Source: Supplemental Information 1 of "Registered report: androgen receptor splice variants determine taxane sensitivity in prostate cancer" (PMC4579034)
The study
The earlier work compared two shortened splice variants of the androgen receptor, ARv567 and ARv7. It tested whether they associate with microtubules and how they respond to drugs that stabilise or destabilise microtubules, including the taxane docetaxel. The replication covers only tumour growth in mice and Western blots, not imaging.

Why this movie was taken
Probably to follow the location of a receptor form in living cultured cells. One panel, 13 frames, green fluorescence on black, 10 µm scale bar. The green signal is probably a fluorescently tagged androgen receptor, but the file does not say so. The cell line, the receptor form (full-length, ARv567 or ARv7), any drug or hormone, and the frame interval are not given. No clock is printed.

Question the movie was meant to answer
Probably, where in the cell is the green-labelled protein, and does its distribution or brightness change over the recording?

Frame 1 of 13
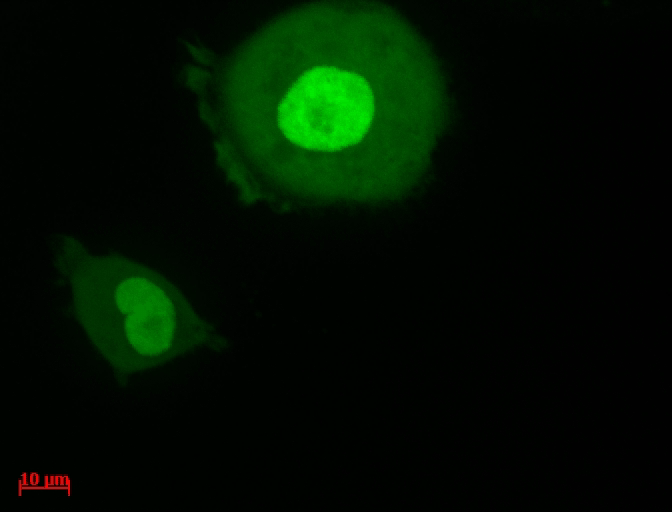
Two cultured cells are holding a labelled protein, probably a tagged androgen receptor, mostly in their nuclei while keeping a weaker pool in the cytoplasm. From other work, full-length receptor without hormone is largely held in the cytoplasm by Hsp90-type chaperones. Androgen binding exposes its nuclear localisation signal, and importins carry it through the nuclear pores, with microtubules and dynein proposed to speed its path to the nucleus. Variants lacking the ligand-binding domain can enter without hormone, so nuclear enrichment alone cannot tell us which form this is. The movie probably asks whether the balance between these pools shifts, and whether that depends on microtubules.

Here the receptor pool looks already imported: in the larger, rounded cell, the nucleus, about 19 µm across, far outshines the cytoplasm. The protein fills the nucleoplasm in a fine mottle, probably reflecting chromatin, and thins over a darker patch that is probably a nucleolus. The cytoplasmic pool is diffuse, without resolved microtubule-like filaments, though a large soluble pool could hide them. The smaller, angular cell expresses less but partitions it similarly, in an indented nucleus. Both cells extend thin, irregular margins, probably ruffles or retraction fibres, suggesting attached cells with an active cortex.

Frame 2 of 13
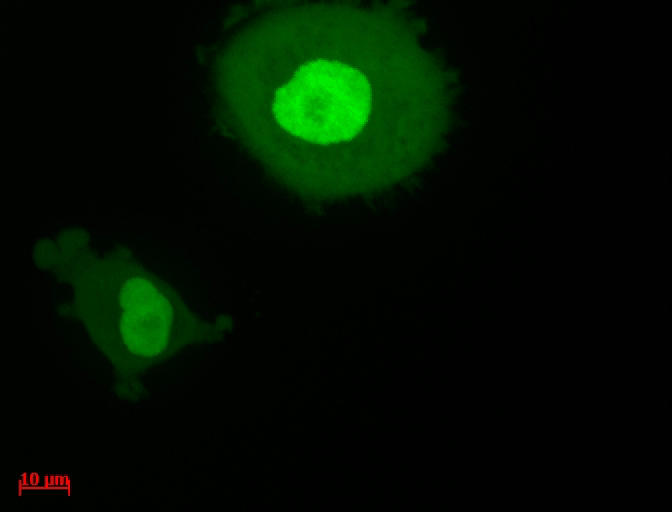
The cells are remodelling their cortex while the receptor's partition between nucleus and cytoplasm barely changes. The smaller cell has pushed out rounded, bleb-like lobes at its corners, the largest about 5-6 µm across. Blebs form when actomyosin tension raises cytoplasmic pressure and the membrane bulges where the cortex is weak or detached. The tagged protein fills these lobes at close to its cytoplasmic level, which fits a freely diffusing soluble pool carried in with the cytosol.

The larger cell has lost the broad ruffle along one flank and now bears short, ragged projections around most of its edge; a focus shift could contribute to that change. Its nucleus has gained a shallow notch, perhaps from cytoskeletal forces or a slightly different optical plane.

In other cells, microtubule loss releases GEF-H1, activating RhoA and contractility, so a destabilising drug is one possible cause. Light stress or spontaneous motility could do the same. Nuclear retention evidently survives this remodelling so far.

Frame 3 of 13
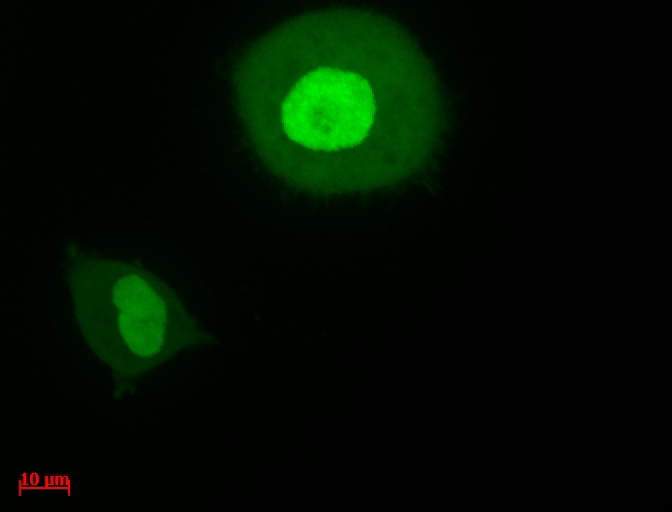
Both cells are drawing in their margins while the receptor stays concentrated in their nuclei. The smaller cell has lost the large rounded lobes at its corners, leaving tapered tips with a few ragged remnants. This reversal supports blebbing: in other cells, actin and myosin II reassemble under the bulged membrane and pull it back, returning cytosol and any soluble receptor to the cell body.

The larger cell's body has narrowed from about 47 to 42 µm and lost roughly 15% of its visible area, with faint, fine projections around a smoother edge. These are probably retraction fibres left where adhesions still hold, which would fit cortical contraction and partial rounding. A higher focal plane would also give a smaller outline and blurred edge, so the two may be combined.

Its nuclear notch has largely smoothed out, so that dent was reversible or a matter of optical plane. Neither cell shows a clear shift of receptor into the cytoplasm, so nuclear retention appears insensitive to these shape changes so far.

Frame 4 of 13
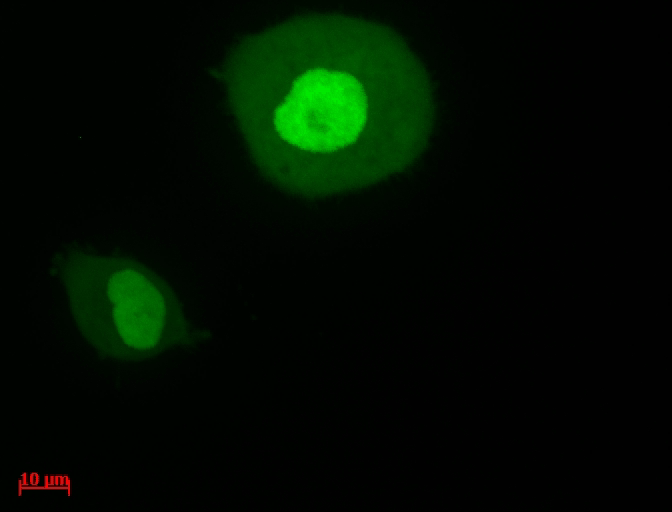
The smaller cell is pulling in one of its anchoring corners while the receptor stays concentrated in both nuclei. Its lower tip and ragged remnants have withdrawn into a rounded edge, leaving a faint thread just beyond it. The thread is probably a retraction fibre marking where adhesions yielded to actomyosin tension. Another corner has thinned to a stalk, and small irregular protrusions persist at the opposite corner, so the cortex remains active but retracts unevenly.

The larger cell's width has almost stopped changing, at about 42 µm, but its visible area has shrunk by about another 5%. Its retraction has therefore slowed rather than ended. It has lost most of the fine fringe along its lower margin, through retraction or a focus change, but keeps a thin projection at one shoulder. Its nucleus has become concave again on the flank facing that shoulder. The dent's return suggests a deformable envelope under changing cytoskeletal load, although a lobed nucleus cut at another height would look similar.

The nucleolus-like gap still excludes receptor, and neither cell shows clear leakage into the cytoplasm, so the nuclear envelope appears to remain an effective barrier.

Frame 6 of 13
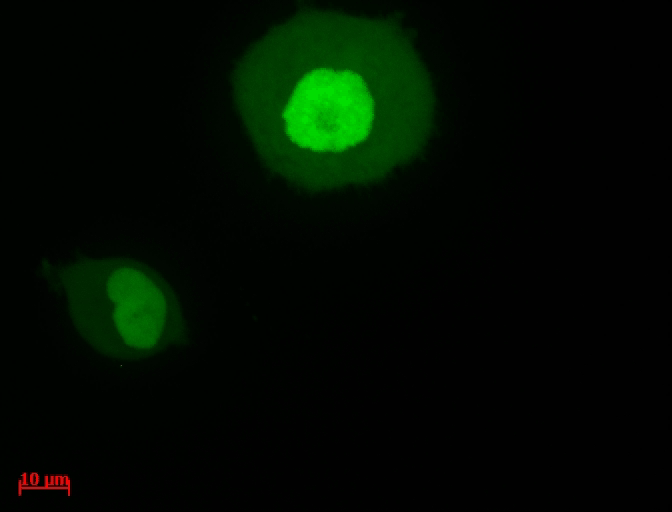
The cells are shifting where their edges are active, and the receptor stays concentrated in their nuclei. The smaller cell briefly re-inflated small lobes on its thinned stalk, then pulled that corner in to a short, blunt tip while ragged protrusions reached farther from the opposite corner. This fits local cycles of bulging and actomyosin retraction, so the earlier thinning was not a steady withdrawal.

The larger cell has lost its side projection and formed new ragged ones at the opposite upper shoulder. Its nucleus has moved about 1.5 µm away from the formerly concave flank; that flank has filled out and a new notch has appeared at the top. The smaller cell's nucleus stayed put, so stage drift is unlikely, and changing cytoskeletal forces or slight nuclear rotation are probable.

Both cytoplasms have dimmed by 8-10%. The smaller nucleus dims almost as much, so its partition is unchanged, which favours photobleaching or a focus change over transfer. The larger nucleus dims by only about 2%, so its contrast with the cytoplasm rises slightly; that could be modest further accumulation or the display compressing bright levels.

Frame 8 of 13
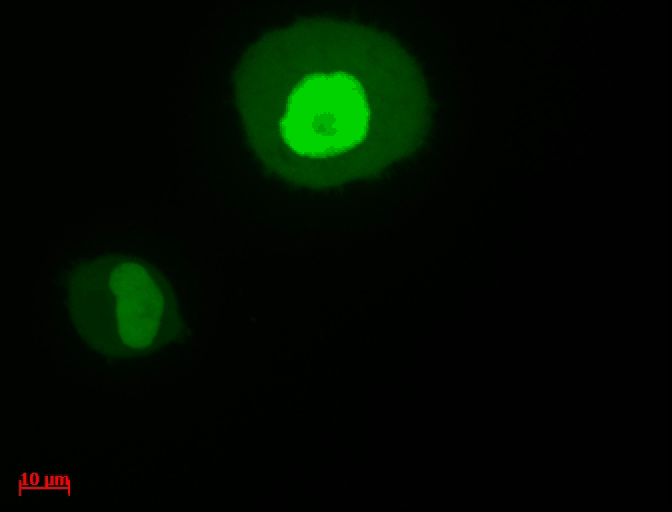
The smaller cell is becoming rounder as its corners draw in, and the receptor remains nuclear in both cells. Its ragged upper protrusions withdrew first, while the opposite tip briefly pushed out small lobes and then shrank to a wisp. The cell body has shortened from about 27 to 25 µm with little loss of area, which fits actomyosin tension overcoming adhesion at its tips. Its nucleus has become slightly narrower and longer, so the changing load probably reaches the envelope, although nuclear rotation would look similar.

The larger cell has pulled in its upper margin by 1-2 µm and resorbed the projections on that shoulder, leaving short, fine spikes. Its nucleus has shifted about another 1 µm away from that shoulder, while the smaller cell's nucleus moved about half as far in a different direction, again favouring cytoskeletal forces over stage drift.

The larger nucleus now looks uniform apart from its nucleolus-like gap, but its coarse, stepped shading points to lost display levels, not receptor redistribution. The cytoplasm shows no matching gain or loss.

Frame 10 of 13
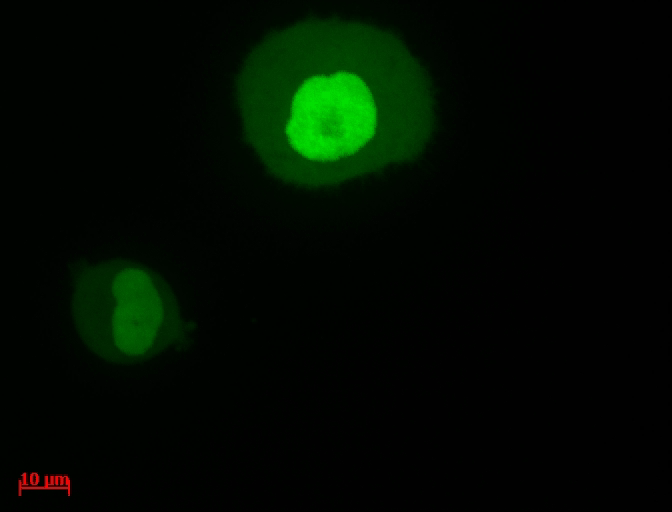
The cells keep cycling through local protrusion and retraction, and the receptor stays concentrated in both nuclei. The smaller cell pushed out small lobes at two opposite corners. The cluster beside its nucleus persists, while the other has faded to a wisp. These sites remain active although its body is still compact. The larger cell briefly extended ragged processes from two points along one flank, then withdrew them, consistent with repeated membrane bulging and actomyosin recovery.

The larger nucleus moved about 1 µm, but the cell's side margins moved similarly, so nuclear displacement within the cytoplasm is not needed here. The smaller cell and its nucleus also shifted together. The notches in both nuclei are somewhat sharper, through envelope deformation or a changed optical plane.

Fine mottle has returned in the larger nucleus, supporting the display-level explanation for its earlier uniformity. The smaller nucleus has dimmed by about 12% while its cytoplasm fell only about 3%, so its nucleus-to-cytoplasm contrast drops from about 2.7 to 2.4. Uniform bleaching alone would dim both alike. A thicker cytoplasm in the rounded cell, adding light above and below the focal plane, could offset bleaching there; a focus change or slow export also remains possible.

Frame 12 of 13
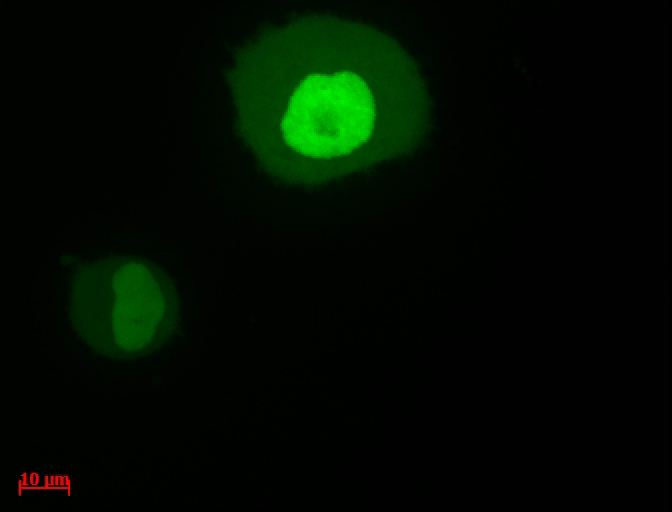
The cells are moving their active edges to new sites while the receptor stays concentrated in the nuclei. The smaller cell has pulled in the lobe cluster beside its nucleus, leaving a nearly round body about 21-22 µm across. Its opposite corner re-extended only a small, thin process. This again fits local bulging followed by actomyosin recovery, and the compact body suggests that few extended contacts remain.

The larger cell briefly formed a corner on one upper shoulder, then smoothed it and spread about 2 µm at the opposite shoulder with a ragged fringe. That outward movement argues against steady contraction, though a focus change could exaggerate the fringe.

The larger nucleus has lost the small step on its flank and its top notch has broadened; the smaller nucleus's indentation has become shallower, through changing load or optical plane. The nucleolus-like gap persists. The smaller nucleus has dimmed by about another 7% while its cytoplasm holds level, so its contrast falls again, to about 2.2. Its label summed over the nuclear outline drops less, because that outline has broadened slightly. Neither cytoplasm gains receptor clearly, so export is not shown, but slow loss from this nucleus cannot be excluded.

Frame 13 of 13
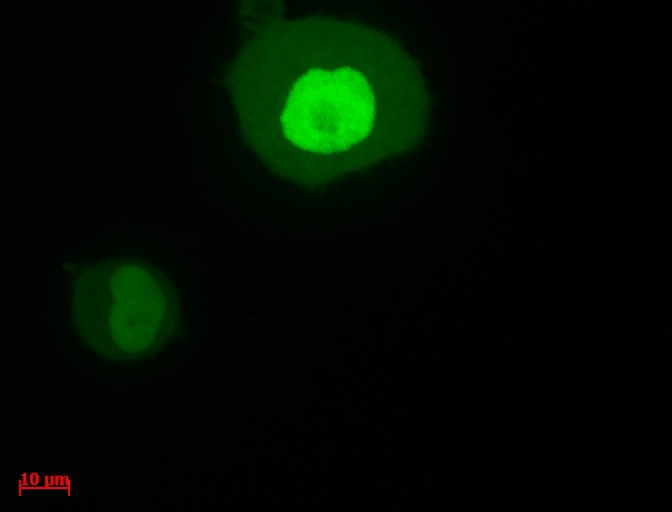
The larger cell has thrown out a new burst of protrusion while the receptor stays concentrated in both nuclei. A lobed projection about 9 µm wide now rises from its upper shoulder and leaves the field, so its full reach is unknown. The projection carries only dim label, consistent with soluble cytoplasmic receptor entering a bleb or ruffle, although a neighbouring cell's edge cannot be excluded. The ragged fringe on the adjacent flank has mostly smoothed out, so cortical activity has again moved rather than stopped.

The larger nucleus has shifted roughly 1 µm toward the top of the cell while the lower margin stayed nearly still, which favours movement within the cytoplasm, probably from cytoskeletal pulling or flow. The smaller nucleus has a slightly deeper fold on one side and a broader outline, through envelope deformation, flattening or rotation.

Across the movie, nuclear enrichment outlasts repeated shape change, but the cells diverge: nucleus-to-cytoplasm contrast has risen from about 2.9 to 3.5 in the larger cell and fallen from about 2.7 at mid-movie to 2.1 in the smaller. No cytoplasm brightens. Without known treatment or timing, this cannot show whether import depends on microtubules.

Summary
A labelled protein, probably tagged androgen receptor, is concentrated in the nuclei of two cells, with a weaker cytoplasmic pool. In other work, importins carry full-length receptor and ARv567 through nuclear pores, while ARv7 may use another route (PMC9398446); retention reflects import, export and chromatin binding. With no clock or interval, time can be given only as frame number.

In frame 1 both nuclei are already loaded. By frame 3 the larger cell has narrowed from about 47 to 42 µm and lost its flank ruffle, through retraction, a focus change or both. Its area shrinks more slowly until about frame 10 while small protrusions come and go around its edge, and a larger lobed projection appears beside it in frame 13. The smaller cell changes from angular (frame 1) to compact (frame 10) and nearly round (frames 12-13), with transient bleb-like lobes at its corners. Cycles of membrane bulging and actomyosin recovery would explain this.

Both nuclei change outline, yet the receptor stays concentrated in them. The smaller cell dims in nucleus and cytoplasm up to frame 6, and from frame 8 mainly in its nucleus.

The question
The movie answers this partly. The labelled protein is mainly nuclear in concentration in both cells throughout, diffuse in the cytoplasm and reduced over a nucleolus-like patch in the larger nucleus (frames 1, 3, 6, 10 and 13). The balance is not perfectly steady. In the larger cell the nuclear level holds while the cytoplasm loses about 15%, so contrast rises from about 2.9 to 3.5. In the smaller cell the nucleus loses about 22% between frames 8 and 13 while the cytoplasm stays level, so contrast falls from about 2.7 to 2.1.

Uniform bleaching alone explains neither trend. No cytoplasm brightens, and in the smaller cell the nuclear share of the summed label stays near 57%, so net export is not shown. Bleaching combined with cell thickening, a broader nuclear section or a focus change is likelier, and coarse display levels limit the larger nucleus. A companion movie shows a nucleus emerging from initially near-even label as its cytoplasm dims, a shift far plainer than anything here. Without the receptor form, hormone, drug or timing, the movie cannot show how the protein entered or whether microtubules matter.

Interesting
First, the smaller cell rounds up while its corners bleb (frames 1-13). This could reflect RhoA-driven contractility, which other work finds after microtubule loss and also after the taxane paclitaxel (PMC13559774), light stress, or entry into mitosis, although its intact nucleus gives no sign of division. I am confident of the rounding, not its cause. Untreated and low-light controls, a tubulin marker and ROCK inhibition would test it.

Second, the smaller nucleus keeps a fold on the same side throughout, while the larger nucleus has a top notch in frames 6, 10, 12 and 13. The folds may mark sites of cytoskeletal load or weak lamina. I am moderately sure they are real, since optical sectioning could alter them. Z-stacks with lamin and tubulin labels would help.

Third, the nuclear label is finely mottled, without obvious discrete foci. In other work, hormone-bound full-length receptor forms foci, whereas forms lacking the ligand-binding domain do not (PMC11506798), and ARv7 stays on chromatin only briefly (PMC9398446). A truncated variant or unliganded receptor would therefore fit, but this is tentative at this resolution and with coarse display levels. FRAP and finer-graded imaging with and without hormone would test it.

